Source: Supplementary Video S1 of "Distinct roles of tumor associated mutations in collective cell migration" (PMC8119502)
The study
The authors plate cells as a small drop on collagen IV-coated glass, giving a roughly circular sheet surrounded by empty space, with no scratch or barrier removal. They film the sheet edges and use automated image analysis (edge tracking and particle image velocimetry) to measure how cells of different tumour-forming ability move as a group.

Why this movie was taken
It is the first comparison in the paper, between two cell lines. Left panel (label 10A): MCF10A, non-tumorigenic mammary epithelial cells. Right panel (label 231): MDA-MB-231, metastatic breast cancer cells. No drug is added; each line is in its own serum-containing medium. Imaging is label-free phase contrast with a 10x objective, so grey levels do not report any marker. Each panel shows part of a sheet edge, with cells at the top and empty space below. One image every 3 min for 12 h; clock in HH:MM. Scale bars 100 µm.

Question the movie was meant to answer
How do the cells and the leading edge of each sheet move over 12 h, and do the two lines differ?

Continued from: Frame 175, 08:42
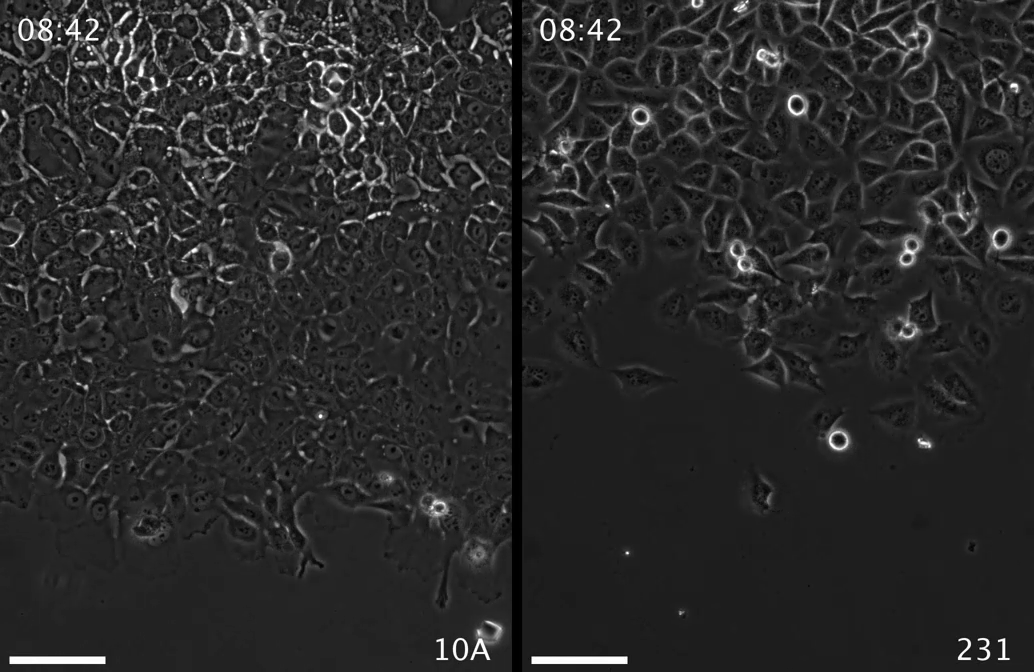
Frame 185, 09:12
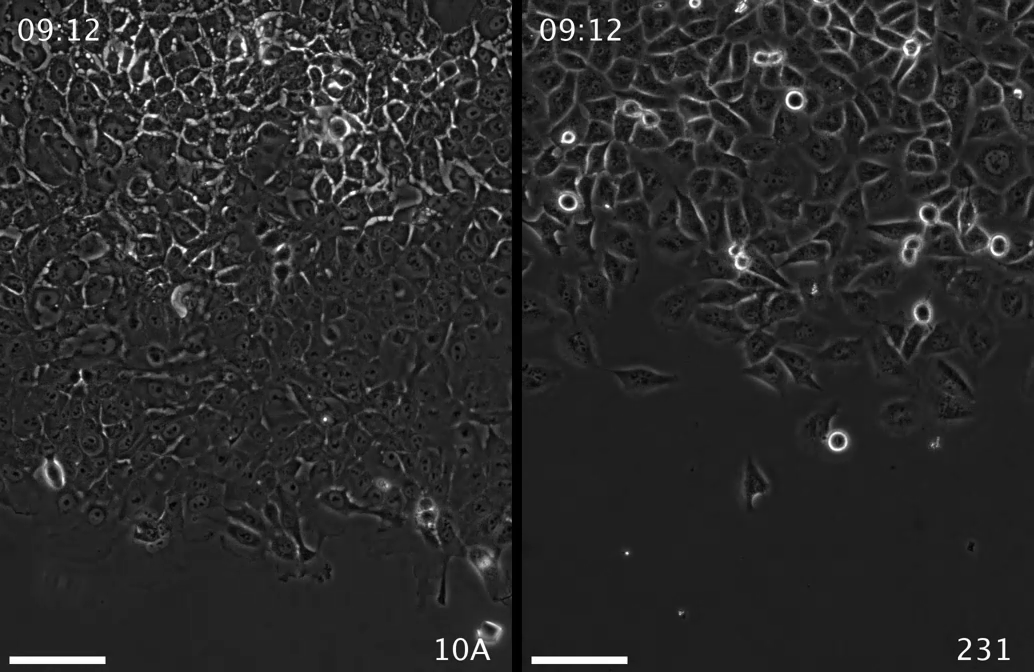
The MCF10A edge probes, then fills in. At the old leading site, one prong of the fork lengthens by about 20 µm and holds until about 09:09, but is gone by 09:12. Meanwhile a broad, ragged lamella spreads between the prongs, so the edge ends only about 5 µm beyond its 08:42 position, with thicker cell bodies drawn slightly closer behind it. The prong's adhesions probably failed, while wider Arp2/3-driven spreading kept the ground nearer the body. The narrow stalk beyond the bay thins without advancing, so it probably no longer leads, and its rounder neighbour has brightened but not divided. An interior cell cleaves between 08:51 and 08:57 and its daughters are flattening by 09:12. A flat cell near the margin pulls in to an oval, perhaps entering mitosis, and the layer stays closed.

In MDA-MB-231, one frontal doublet respreads into spindles by 08:57, just as an adjacent cell rounds up. An interior round cell divides between 09:03 and 09:06, and others round, while the detached sphere near the front remains undivided. The foremost cell re-forms a tapered shape pointing back toward the sheet: polarity returns, but not outward migration.

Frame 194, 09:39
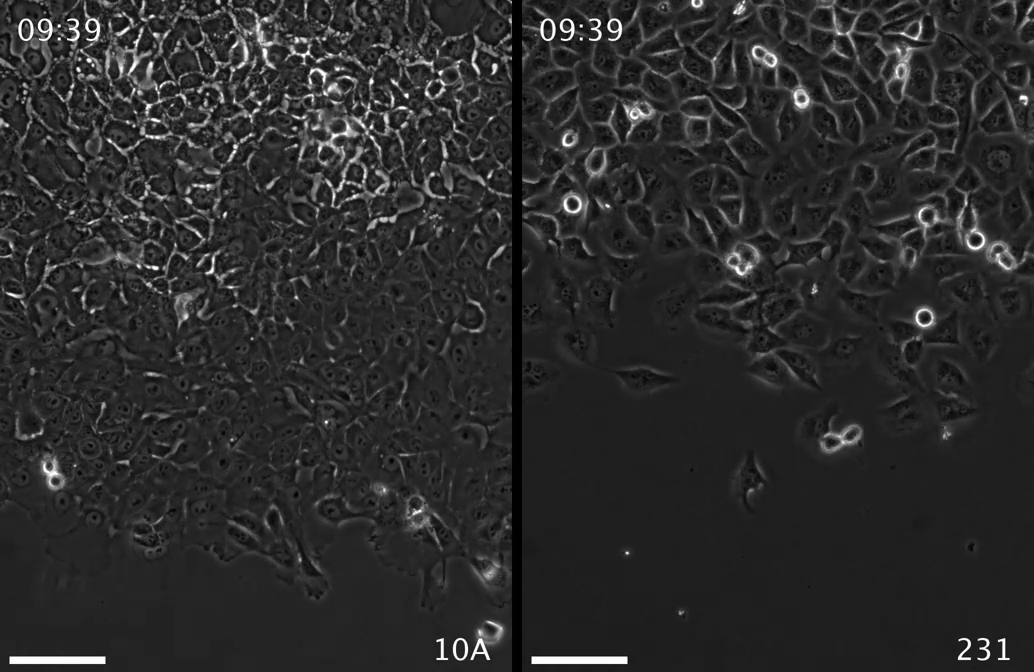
MCF10A edge cells resume protruding on both sides of the bay. At the old leading site, the tip lengthens by roughly 15–25 µm, while the thinned stalk beyond the bay reopens into a ragged fan and a thin lamella spreads into the bay beside it. My earlier view that the stalk had stopped leading was premature: it has regained a broad protrusion, probably through renewed Arp2/3-driven actin assembly, though its tip gains little. The oval cell near the margin divides between 09:30 and 09:36, confirming mitosis, and the layer around it stays closed.

In MDA-MB-231, the sphere near the front, apart from the main population, elongates by 09:30 and cleaves by 09:36, just over an hour after rounding. It touches a single flat neighbour the whole time and needs no surrounding layer. A round cell near the side divides by 09:18, and the spindle beside it rounds by 09:36. Another spindle, near the middle of the front, pulls in its tail by about 09:24 and rounds. The foremost cell only remodels its outline, so the front still gains nothing.

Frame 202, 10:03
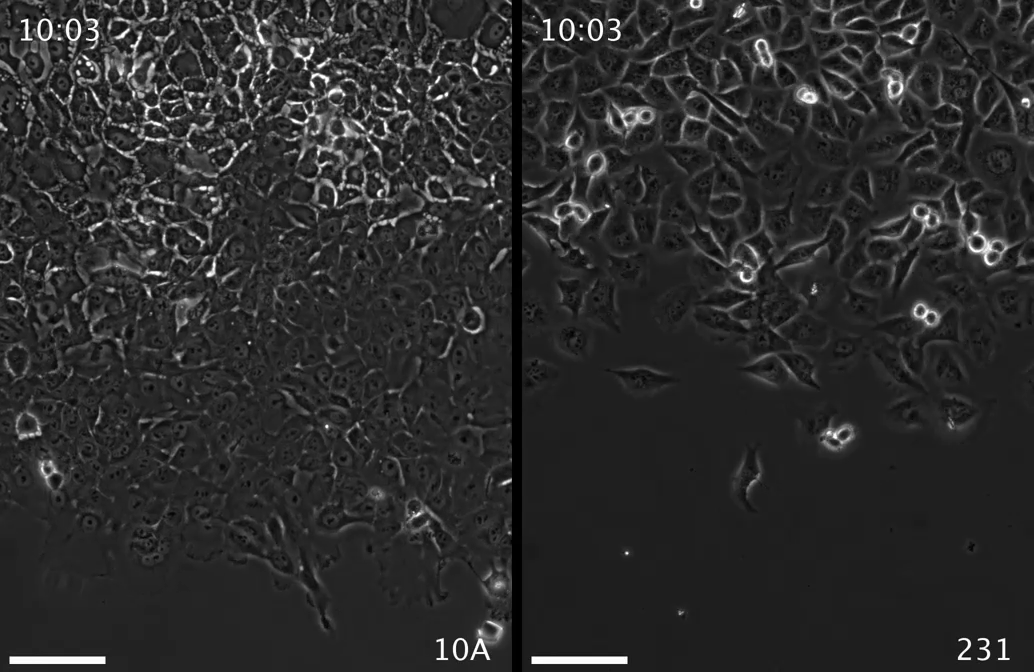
The MCF10A leading site now advances by stretching rather than by broad spreading: its tip reaches another 30–35 µm outward while the ragged fan narrows to a thin, pointed process that stays joined to the sheet. Protrusion is probably concentrated at the tip while the flanks retract, so the cell body trails, much as it did before the 06:30 collapse. On the far side of the bay, the reopened fan gains no clear ground. Behind the margin, the recent daughter pair is starting to flatten, and a nearby cell has drawn in and brightened, perhaps before mitosis.

In MDA-MB-231, three round cells become doublets by 09:48, including one near the front, and another follows by 09:51; a round cell near the side stays undivided. The detached frontal pair draws close together without fully respreading, probably because cortical tension is still high. Behind the front, an oval cell elongates into a spindle, while the foremost cell only bends and slims, adding no clear outward gain.

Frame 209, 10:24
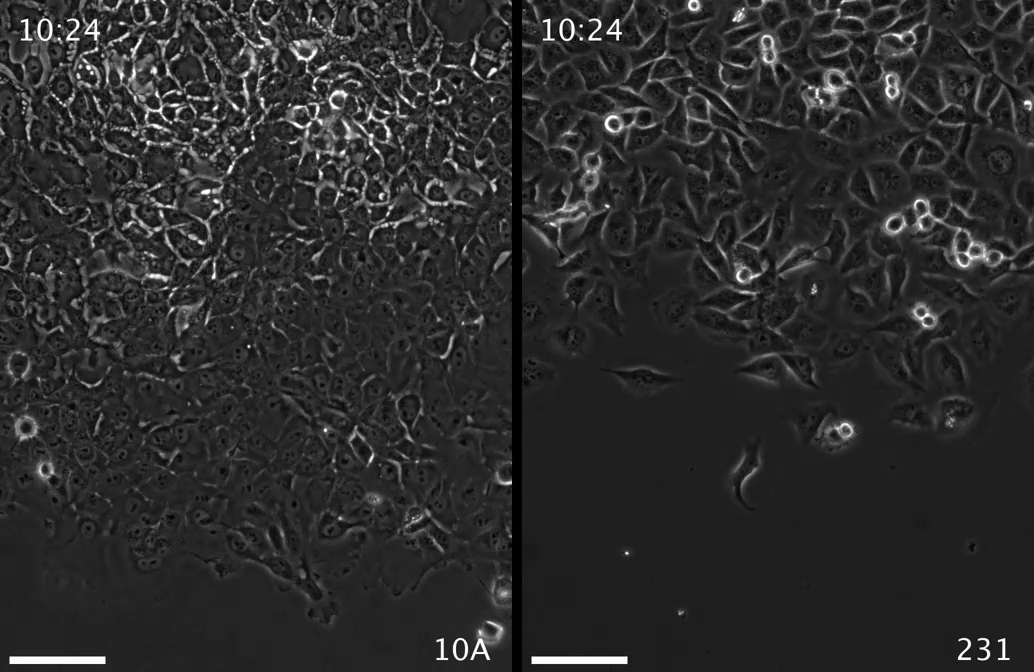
The MCF10A leader stops stretching and broadens again. Its tip creeps out a few micrometres by 10:09, then slips back about as far or slightly more and opens into a small ragged fan by 10:24, and the stalk behind it thickens as the cell body catches up. Tip adhesions probably hold while actomyosin pulls the rear forward. This time the stalk shortens without rounding up, unlike the 06:30 collapse. A new ragged protrusion appears on one flank, and beyond the bay the narrow process gives way to a broad, thin lamella. The drawn-in cell near the side of the sheet is now round, probably entering mitosis.

In MDA-MB-231, two round cells divide between 10:18 and 10:21, including the undivided one near the side, while a spindle beside a doublet draws in and rounds. One interior daughter pair, already separate at 09:54, does not respread: it piles into a compact bright mass by 10:15 and becomes irregular and blebbed from 10:18, possibly dying or re-forming its cortex, as a neighbour rounds. Of the detached frontal pair, one daughter flattens while the other stays round, so respreading is not synchronised. The foremost cell only slims into a crescent, with no outward gain.

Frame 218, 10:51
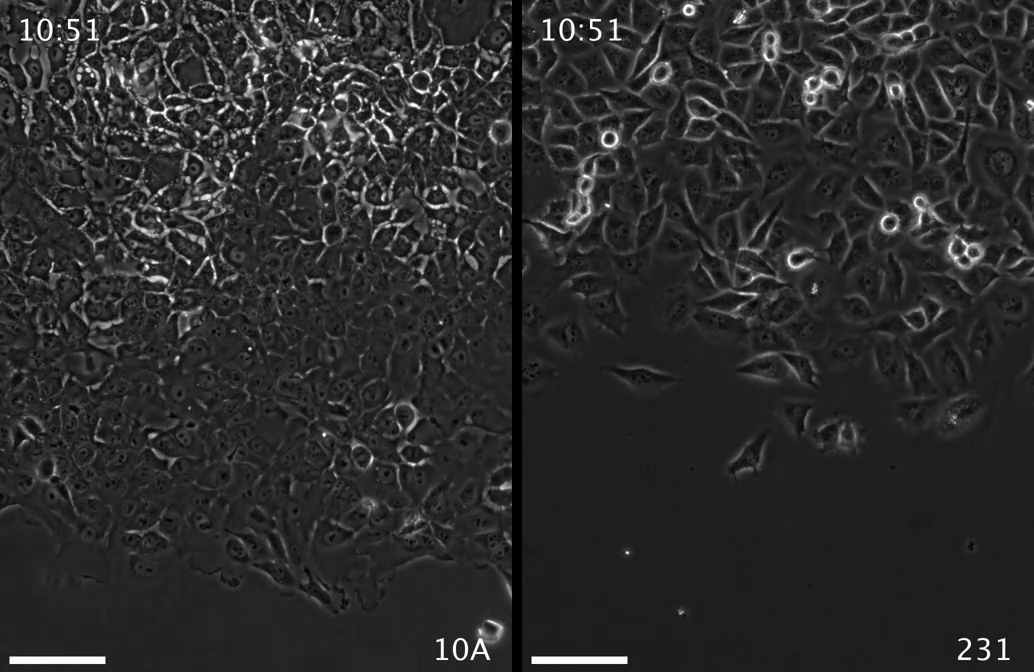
The MCF10A sheet now advances by filling in around its leader, which gives back a little ground. The leader's tip holds until about 10:45, then slips back roughly 15 µm, while a thin, ragged lamella spreads beside it and largely closes the bay. Lamellae also creep outward along the opposite flank, so protrusion is again shared among edge cells, probably through renewed Arp2/3-driven actin assembly. The round cell near the side divides by about 10:33, and its daughters have flattened by 10:51. Two cells behind the margin round up, probably for mitosis, without opening the layer.

In MDA-MB-231, the blebbed interior pair shows two small spheres again by 10:30 and is still rounded at 10:51, almost an hour after its daughters separated. Blebbing was therefore not immediate disintegration, but slow re-adhesion or damage both remain possible. Two doublets and the still-round detached frontal daughter respread, while a spindle behind the front contracts toward a sphere between 10:42 and 10:51, still with a tail. The foremost cell withdraws its outward tail and becomes compact and angular, losing reach as it repolarises.

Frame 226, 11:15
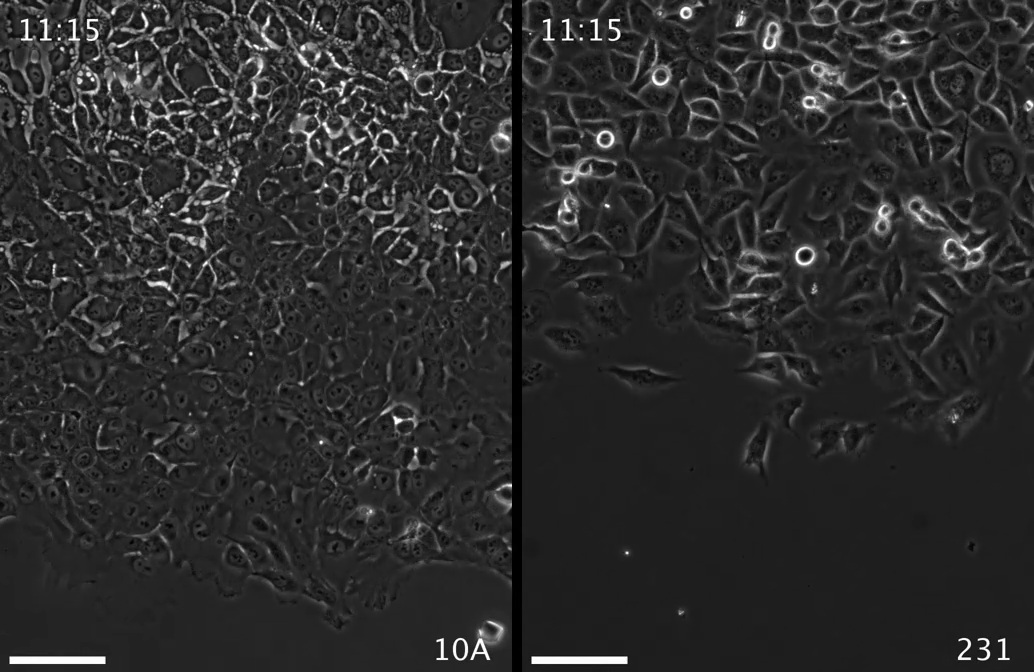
The MCF10A leader goes back to extending while the lamellae beside it hold. Its tip regains the ground it gave up, reaching roughly 15–20 µm further out, and the ragged margin on the opposite flank creeps out about 10–15 µm. Lost reach was therefore a pause in a protrusion–retraction cycle, probably Arp2/3-driven extension alternating with actomyosin pull, and not loss of the leading site. Of the rounded cells behind the margin, one appears to split around 11:00 and soon flattens, and another probably cleaves by 11:12–11:15; the layer stays closed around both.

In MDA-MB-231, a round cell behind the front becomes oval by 11:03–11:06 and is a doublet by 11:12. The spindle that was contracting draws in its last tail by about 11:03 and remains an undivided sphere. The detached frontal daughters are now both spread. The foremost cell turns its long axis outward and puts out a thin process, but its body shifts about 10 µm, mostly sideways, with no clear frontal gain.

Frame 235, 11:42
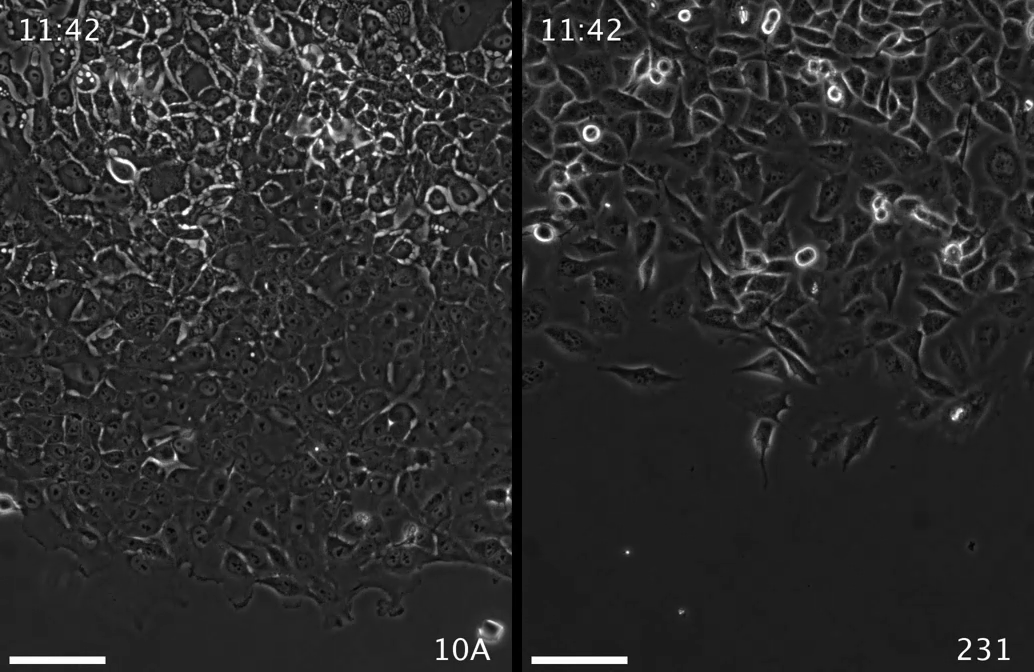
MCF10A protrusion shifts to the leader's flank while its tip holds within a few micrometres. On the bay side, a ragged, looped lamella spreads roughly 15–20 µm outward, probably through local Arp2/3-driven actin assembly, so reach is again shared. The bright cells behind the margin have flattened by 11:24 and rejoined a closed layer. Deeper in the sheet, one cell draws in to a bright oval by about 11:33, and a cell near the margin at the side of the sheet rounds up over the same minutes, both probably before mitosis.

In MDA-MB-231, an interior round cell becomes a doublet by 11:33, and a cell near the side rounds over the same period. The sphere formed from the contracting spindle turns oval only at 11:42, probably entering anaphase. Another spindle slides about 30–35 µm toward open space, but still behind the front. The foremost cell's body draws back about 15–20 µm until its inner end meets a neighbour, from about 11:21–11:27, while its outward process lengthens slightly. That process, which looked like new outward reach at 11:15, now behaves more like a trailing tail anchored by adhesions, and the cell has stopped being detached.

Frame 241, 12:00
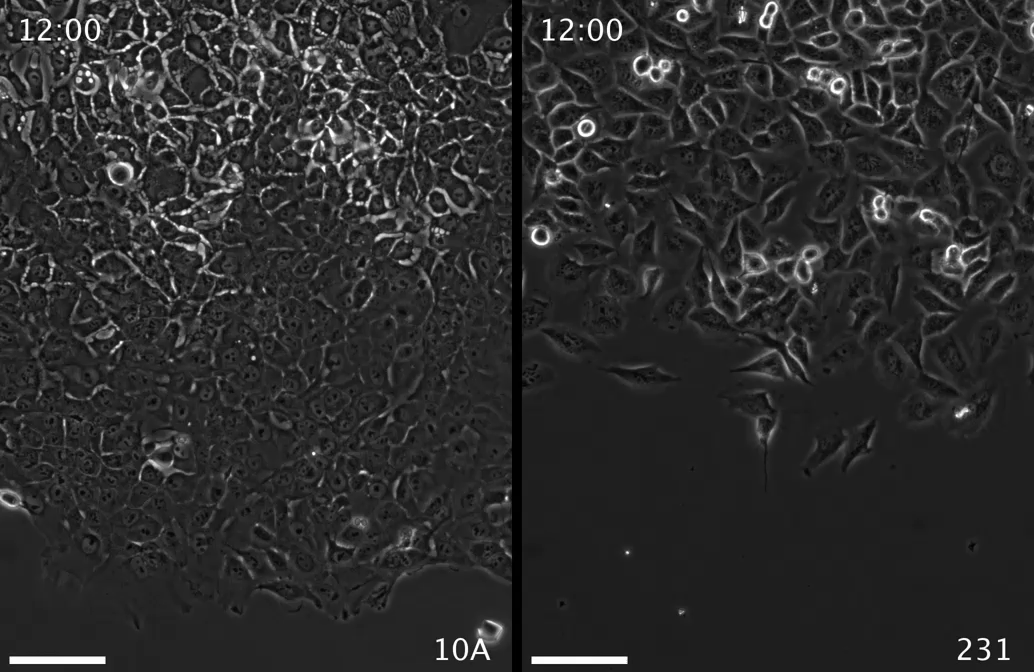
The MCF10A leading site ends the film by drawing in a flank while holding its forward reach. The looped lamella on the bay side folds into a narrow, pointed process by 12:00, and the tip beside it stays within a few micrometres. Actomyosin retraction is probably overtaking Arp2/3-driven spreading there, as in earlier cycles. The deep oval cell rounds fully but has not divided, and the layer stays closed.

In MDA-MB-231, the oval cell behind the front cleaves between 11:42 and 11:48, confirming anaphase, and its daughters are still partly rounded at 12:00. A nearby spindle pulls in its tail and shortens, perhaps before mitosis. The foremost cell's body draws back another 5–10 µm against the neighbour it now touches, as its outward process thins in place, supporting a trailing tail.

Over 12 h, these fields show MCF10A advancing about 190 µm as a joined sheet through changing leaders, while MDA-MB-231 cells divide and move individually and their front gains only about 10–30 µm on average. Local tissue displacement is of similar speed in both, roughly 10 µm/h, but nearly all of it points outward in MCF10A and very little does in MDA-MB-231. The lines therefore differ mainly in shared direction. Different media and single fields limit how far that generalises.

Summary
The MCF10A cells move as a connected epithelium: edge cells extend lamellae while the layer behind follows without opening lasting gaps. From 00:00 to 12:00 the margin advances about 190 µm (roughly 165–215 µm along its length) through repeated protrusion and retraction. Tissue far behind the margin also flows outward, at about 7–10 µm/h, while the margin gains about 16 µm/h, so the layer probably stretches as it spreads. A pointed leader-like cell emerges by about 04:09, stretches until about 06:30, rounds up, divides by 08:00, and its daughters respread at the same site; meanwhile neighbouring cells carry the advance. Cells also divide at and behind the margin without breaking it. Cadherin-coupled actin and Arp2/3-driven lamellipodia, known from other work, probably underlie this, but phase contrast reports neither.

The MDA-MB-231 cells, described elsewhere as lacking classical cadherins [PMC2656544], form a loose population. They lengthen, retract tails, turn and divide individually, and rearrange the interior. The front gains only about 10–30 µm on average: some stretches gain 80–90 µm by filling in, while the most forward group of cells pulls back. The foremost detached cell changes polarity repeatedly; by 12:00 its body lies about 50 µm nearer the population than at the start, touching a neighbour, with a thin tail pointing outward.

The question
The lines clearly differ in these fields. MCF10A keeps one continuous, ragged margin that advances throughout (00:00, 05:12, 08:12, 10:24, 12:00), while the MDA-MB-231 front is discontinuous from 00:00 and has moved little by 12:00. The difference lies in direction more than speed. Measured as local displacement over 12-minute steps, both move at roughly 10 µm/h on average (medians about 10.5 for MCF10A and 7.4 for MDA-MB-231), but the mean outward velocity is about 9.5 µm/h in MCF10A and 1.3 µm/h in MDA-MB-231. Metastatic origin therefore does not mean faster sheet expansion here. A second MCF10A field from the same study moves with similar outward alignment and advances about 120 µm, although some cells there lie detached ahead of the sheet. Single-cell persistence and neighbour-to-neighbour coordination were not measured. One field per line in this film, different media and different starting packing prevent attributing the contrast to malignancy or cadherin loss alone.

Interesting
1. An MCF10A leader-like cell withdraws for mitosis (about 06:30–08:00), and protrusion then resumes at its old site from its outer daughter (08:42). Leading may depend on position or tension and be inherited by daughters; in other epithelia, followers pulling from behind help select leaders [PMC6110746]. The sequence is clear, but it is one case. Test: track many leaders with nuclear and actin reporters, and ablate some.

2. Deep MCF10A cells acquire bright, partly beaded borders from about 00:50, increasingly to 12:00, while a broad flatter zone remains behind the margin. This could be a gradient of crowding, thickness or loosened contacts, or partly focus. The second MCF10A field brightens only slightly, so it may not be general. Test: confocal height, E-cadherin staining and monolayer stress microscopy.

3. The area of bright, rounded MDA-MB-231 cells roughly doubles between 05:12 and 10:24–12:00. Partial cell-cycle synchrony, shared lineage or slower respreading could explain it. Some daughters do respread slowly: one interior pair stays round from 08:15 to 12:00, and another, separated by 09:54, blebs at 10:18 and is still mostly rounded at the end. Because rounding stops migration, this may limit spreading. Damage from culture or imaging is not excluded. Test: FUCCI lineage tracking, a death reporter, and frontal gain after blocking cell-cycle entry.

